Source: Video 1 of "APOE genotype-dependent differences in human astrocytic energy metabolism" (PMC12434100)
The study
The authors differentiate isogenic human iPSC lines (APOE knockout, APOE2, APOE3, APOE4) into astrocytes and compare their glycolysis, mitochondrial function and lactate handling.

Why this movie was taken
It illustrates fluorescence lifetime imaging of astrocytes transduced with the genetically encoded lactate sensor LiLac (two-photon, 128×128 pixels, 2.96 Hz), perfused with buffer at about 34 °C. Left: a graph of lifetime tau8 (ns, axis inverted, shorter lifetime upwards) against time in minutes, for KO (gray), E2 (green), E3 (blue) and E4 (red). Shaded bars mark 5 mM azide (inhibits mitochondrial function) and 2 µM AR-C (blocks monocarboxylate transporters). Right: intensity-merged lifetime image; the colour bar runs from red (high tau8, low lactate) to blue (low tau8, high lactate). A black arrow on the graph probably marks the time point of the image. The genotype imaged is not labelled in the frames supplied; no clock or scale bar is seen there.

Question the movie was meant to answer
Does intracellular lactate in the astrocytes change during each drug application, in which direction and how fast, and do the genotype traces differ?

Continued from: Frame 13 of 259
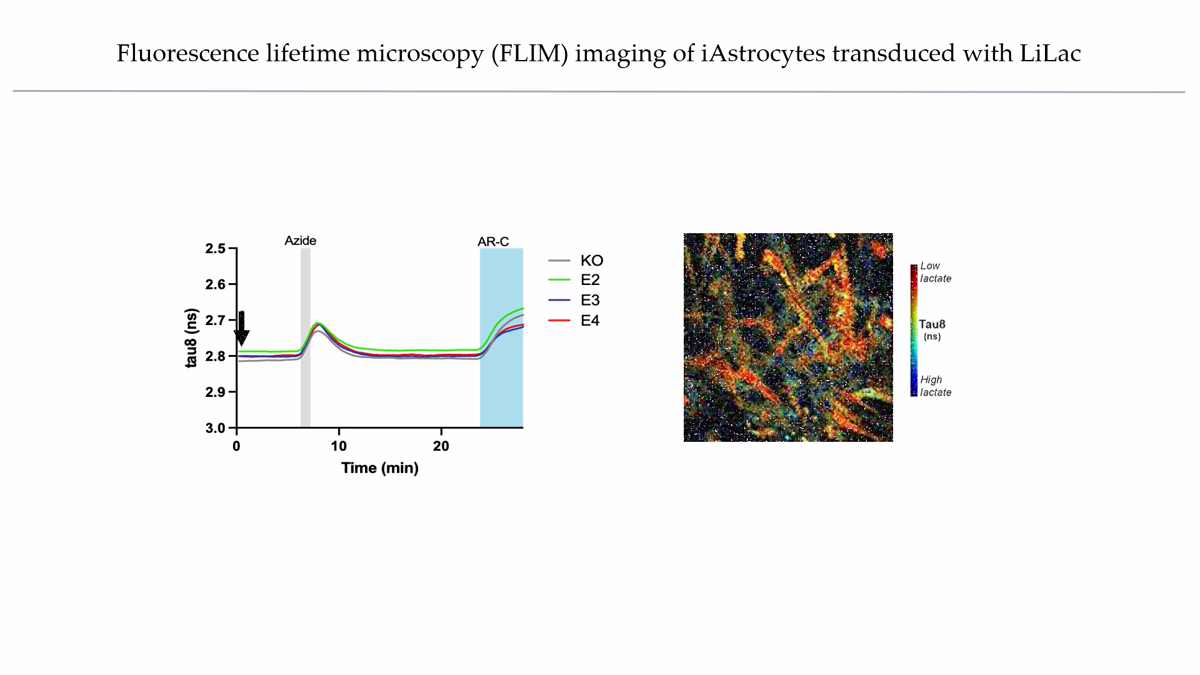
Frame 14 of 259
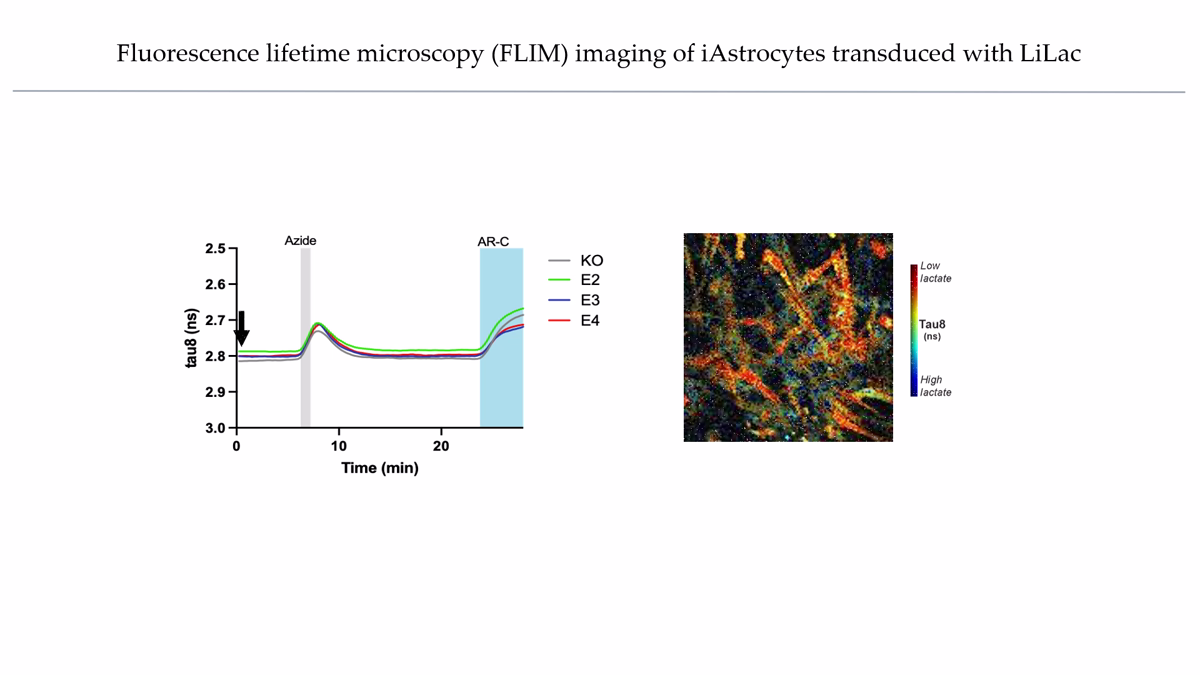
The astrocytes remain in their resting lactate balance. The arrow still points to the first minute or so, before azide, and the fewer stray bright pixels are the dissolve finishing, not a change in LiLac.

With that speckle thinning, a small, dim patch near the lower end of the long central process shows mostly mid-to-short lifetimes, in both this frame and the last. It lies beside strongly labelled, low-lactate processes. This qualifies my earlier remark that the gaps hold no coherent short-lifetime patch. A weakly labelled astrocyte with more lactate could produce it, but so could autofluorescence, for example from lysosomes or debris, or background that outweighs the sparse sensor photons. The patch is dimmer than the mid-scale process, so its lactate reading is less trustworthy. Because both views may show the same underlying image, its persistence does not yet establish a stable difference between cells.

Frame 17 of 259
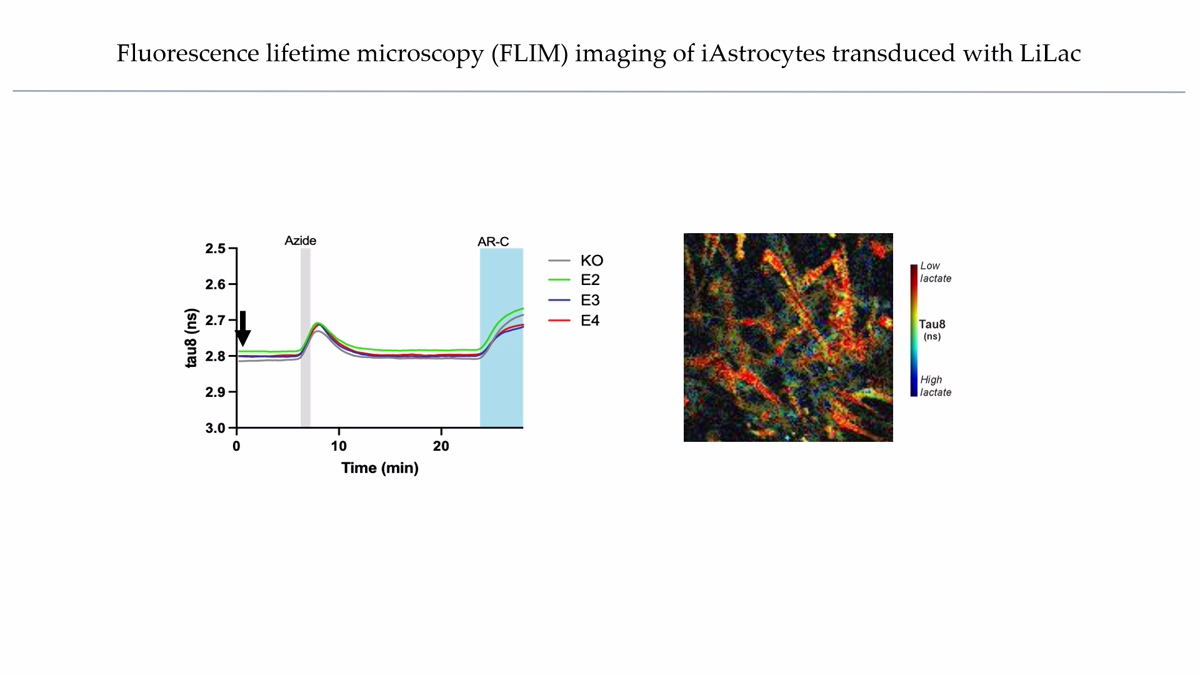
The astrocytes remain in their resting lactate balance. The time arrow has edged forward by several seconds, still within the first minute and well before azide, but the lifetime image has not advanced with it. Its fine speckle is the same as when the dissolve finished, only smoothed, so the cells have not yet been measured a second time.

The same processes therefore keep the same long, low-lactate lifetime, and the mid-scale process and the dim patch by the long central process persist because this is one measurement shown again. Their persistence adds nothing to the case for stable differences between cells. The main bands look slightly more uniform, but smoothing explains that, so it is not evidence that lactate fell. Higher lactate, autofluorescence and chance noise all stay open for the mid-scale process until a new image arrives.

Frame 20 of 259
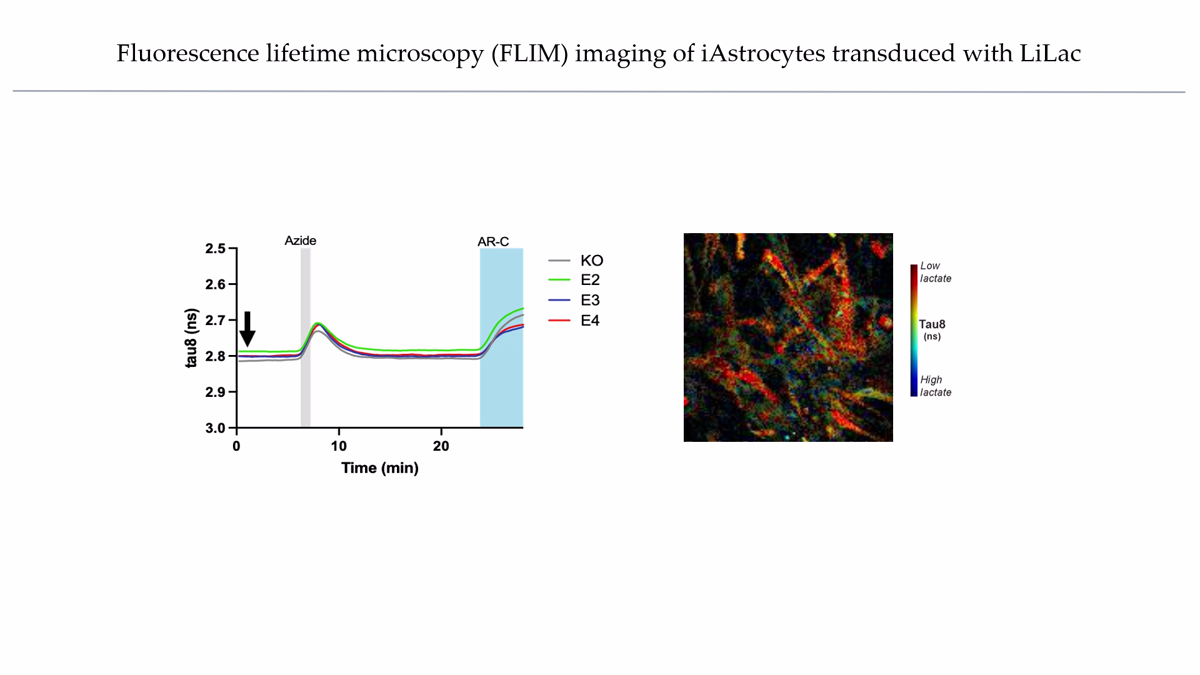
The astrocytes remain in their resting lactate balance. The arrow has advanced by roughly half a minute to about one minute, still some five minutes before azide, where all four genotype traces are flat.

The fine speckle has changed throughout while the cell layout has not, so this is the first new measurement of the cells. The mid-scale process keeps its place, about a third of the way from the long to the short end of the scale against about a fifth for its neighbours, and the mixed-lifetime patch by the long central process also persists. Both are therefore less likely to be chance noise in a single image. Autofluorescence remains possible.

LiLac signal drops by about a third across the whole field in a single step, as the still image gives way to the playing movie. That display switch, rather than bleaching, lost sensor or a change in lactate, explains the dimming. Some mid-scale pixels along the long central process disappear at the same step, so their loss should not be read as falling lactate.

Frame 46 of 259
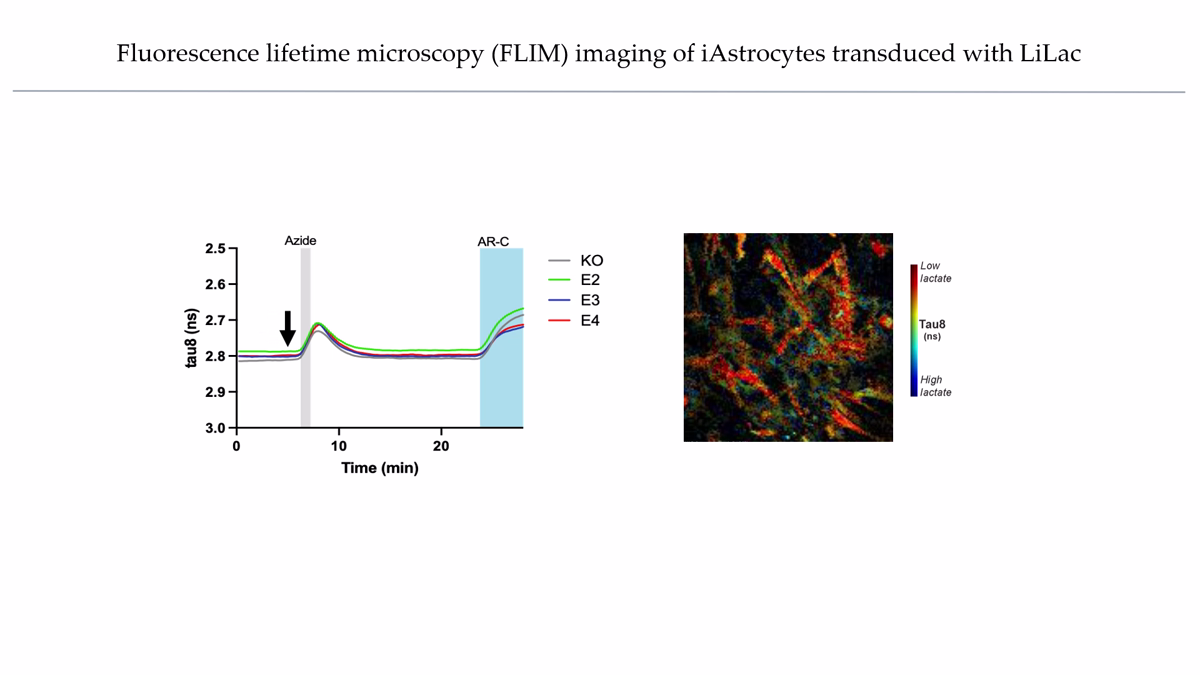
The astrocytes keep their resting lactate balance through about four more minutes, with the arrow now near five minutes and azide a little over a minute away. This plateau is informative because the graph shows azide shifting lifetime by about 0.08 ns within roughly two minutes. An imbalance of even a fraction of that size would have accumulated visibly, yet the traces stay almost flat. KO perhaps creeps toward shorter lifetime by less than 0.01 ns, too little to call a response.

The main LiLac-labelled processes hold their position and their long, low-lactate lifetime, while single pixels flicker. The dimming noted earlier has not visibly progressed, which argues against rapid bleaching. The mid-scale process also persists through these repeated views, so chance noise is now an unlikely cause, though autofluorescence is not excluded. The field therefore offers a stable reference for azide.

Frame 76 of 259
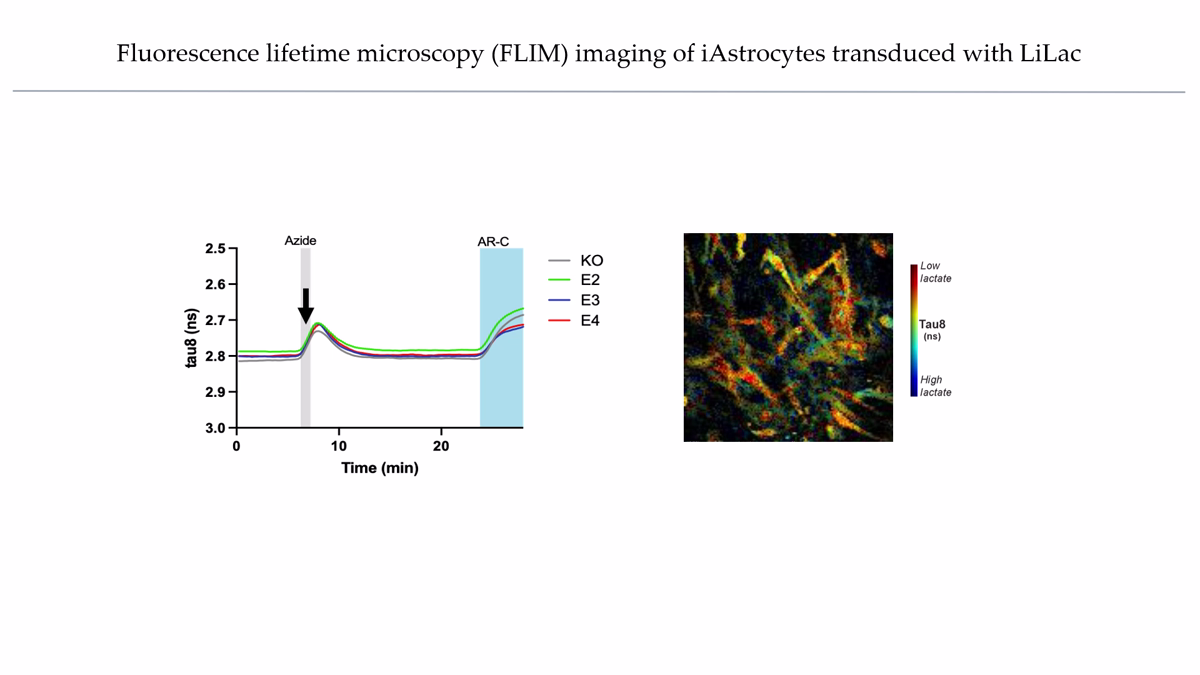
The astrocytes are accumulating lactate under azide. With cytochrome oxidase inhibited, falling ATP probably relieves the brakes on glycolysis, while NADH and pyruvate that mitochondria no longer use are pushed through lactate dehydrogenase faster than transporters export the product. In primary astrocytes the same azide dose raised lactate production several-fold (PMC3582500). LiLac stays at long lifetime until the arrow is inside the azide bar, then moves toward mid-scale. The arrow crosses the bar slowly while new images keep arriving at a steady pace, so the images time the rise better, at about a minute. That fits drug wash-in acting on existing enzymes and metabolites, not new gene expression.

The response is widespread. The long central process shifts most among the large structures, but the shorter arm of the V and the lower bands on the opposite side shift by similar, smaller amounts; those bands merely start lower. A cluster beside them and small rounded cells at the lower edge hardly move. Since weak responders lie close to strong ones, uneven azide arrival is an unlikely cause, and different reliance on mitochondria is more probable.

The original mid-scale process shifts as far as any, so it carries working LiLac. It probably holds more lactate at rest, and autofluorescence no longer explains it.

All four genotype traces are rising at the arrow, roughly halfway to peak; the imaged cells seem further along.

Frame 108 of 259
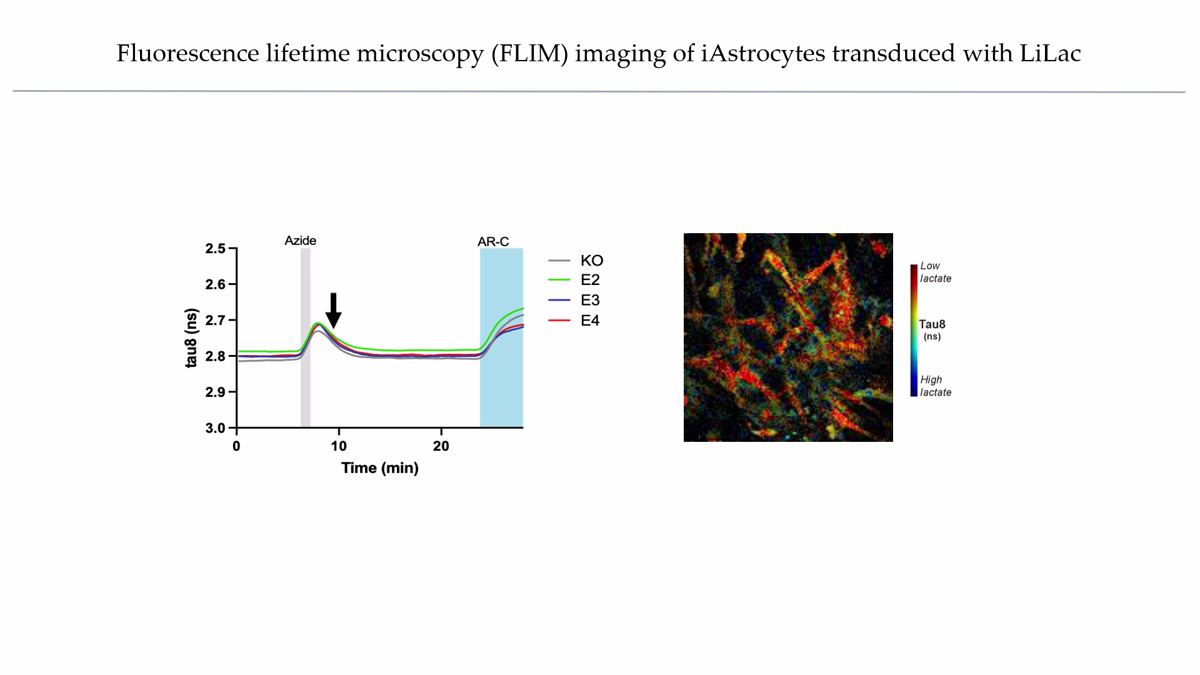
The astrocytes reach their lactate peak and then clear much of it as azide washes out. Azide binds cytochrome oxidase reversibly, so mitochondria can probably resume using pyruvate and NADH while transporters keep exporting lactate. The traces peak near 8 minutes, just after the azide bar, then fall roughly halfway to baseline by the arrow's 9.5 minutes. This fall is slower than the rise, as expected if drug washout, respiratory recovery and export each take time.

The V-shaped, central and lower processes return to long LiLac lifetime in the same positions, falling halfway in under two minutes. Such reversal argues against lasting damage or sensor loss. The mid-scale process falls back too, but is still a little short of its resting lifetime, so that cell clears lactate more slowly. Small cells at the upper edge also shifted with azide and came back, which marks them as lactate-responsive; those at the lower edge changed little.

The imaged cells are already near baseline, ahead of the arrow by almost two minutes. The arrow lagged while crossing the azide peak as the images kept a steady pace, so this lead is one of alignment rather than faster metabolism. All genotypes rise by similar amounts, about 0.08–0.09 ns, so KO's lower peak mostly reflects its baseline.

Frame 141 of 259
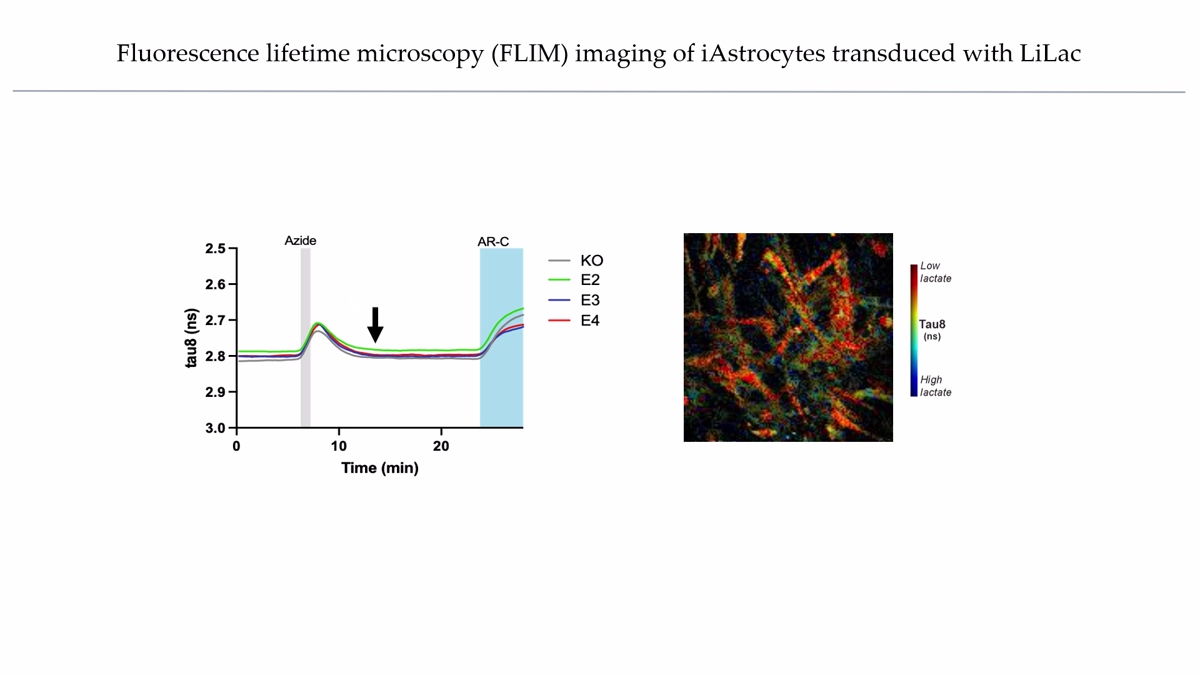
The astrocytes finish clearing the azide-induced lactate and settle into a new steady balance. The fall slows as it nears baseline, roughly halving every one to two minutes and flattening by about 12–13 minutes, with the arrow now near 13.5. Such a tapering decline is expected if export follows the lactate gradient and respiration has recovered, though gradual azide washout could shape it too. The traces do not dip below baseline, so there is no sign that the cells over-clear lactate afterwards.

The V-shaped and central processes keep the long LiLac lifetime they had already regained, and the remaining changes among pixels look like flicker. This strengthens the view that azide caused a reversible metabolic shift without obvious loss of cells.

All four genotypes recover on similar schedules. KO settles slightly nearer the others than before azide, by under 0.01 ns, which could be incomplete recovery or its small earlier drift. Transporter contribution to this clearance remains untested until AR-C.

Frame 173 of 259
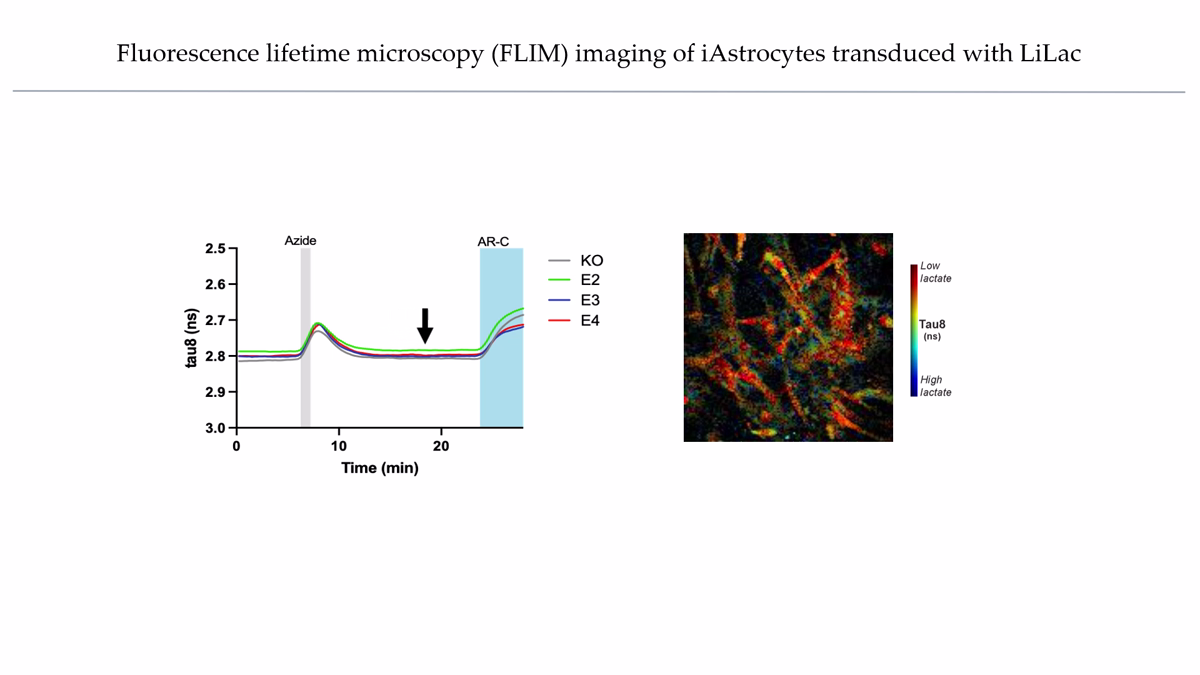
The astrocytes hold their recovered lactate balance for about five more minutes, with the arrow now near 18.4 minutes and AR-C still more than five minutes away. All four genotype traces run almost flat, so production again matches export plus mitochondrial use. No delayed second rise appears, as lasting respiratory damage from azide might have caused. A full return of mitochondrial flux remains an inference, because lactate alone cannot show it.

KO stays slightly closer to the others than before azide without clearly moving back, which makes slow, incomplete clearance less likely than a small shift in its set point or a drift in the measurement.

The LiLac-labelled processes keep their positions, brightness and mostly long lifetimes, with only single pixels flickering. The mid-scale process has settled back to the lifetime it had before azide, so its higher resting lactate looks like a lasting property of that cell rather than a remnant of the drug. The field therefore offers a second stable reference, against which transporter block can be judged.

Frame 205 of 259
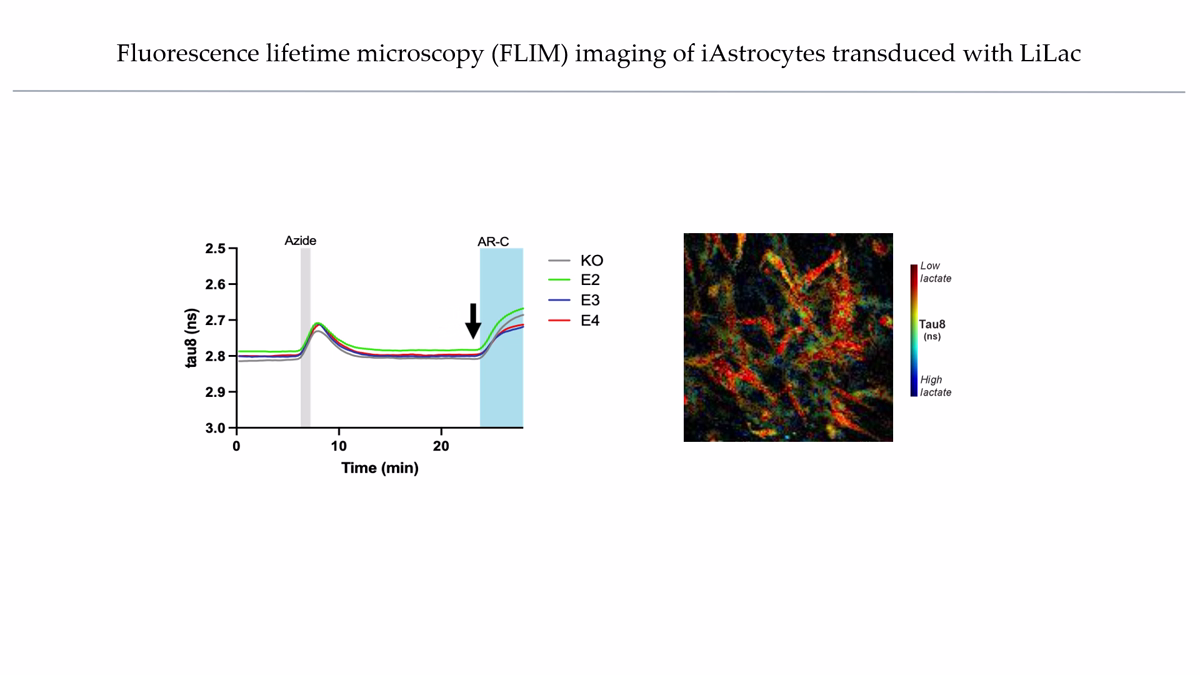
The astrocytes keep lactate production and removal in balance for nearly five more minutes, with the arrow now near 23 minutes and AR-C less than a minute away. All four genotype traces stay flat, and the LiLac-labelled processes keep their positions and long lifetimes apart from pixel flicker.

Small mid-scale cells at the field edge also persist. The upper ones shifted and recovered with azide, so higher resting lactate suits them better than autofluorescence. A lower-edge one hardly answered azide but now sits slightly shorter than it did before the drug, so either slowly rising lactate or non-sensor light could explain it.

This quiet stretch matters for the next step. With lactate steady beforehand, the early slope after transporter block should approximate the net export the cells had been sustaining, provided block is fast. The sensor has room to report it: in permeabilised HEK cells LiLac runs from about 3.0 to 1.8 ns with half-saturation near 2.7 mM at 34 °C (PMC9133083), which would put these resting cells very roughly at 0.5 mM. Differences in that slope would tell more about genotype than the small baseline offsets do.

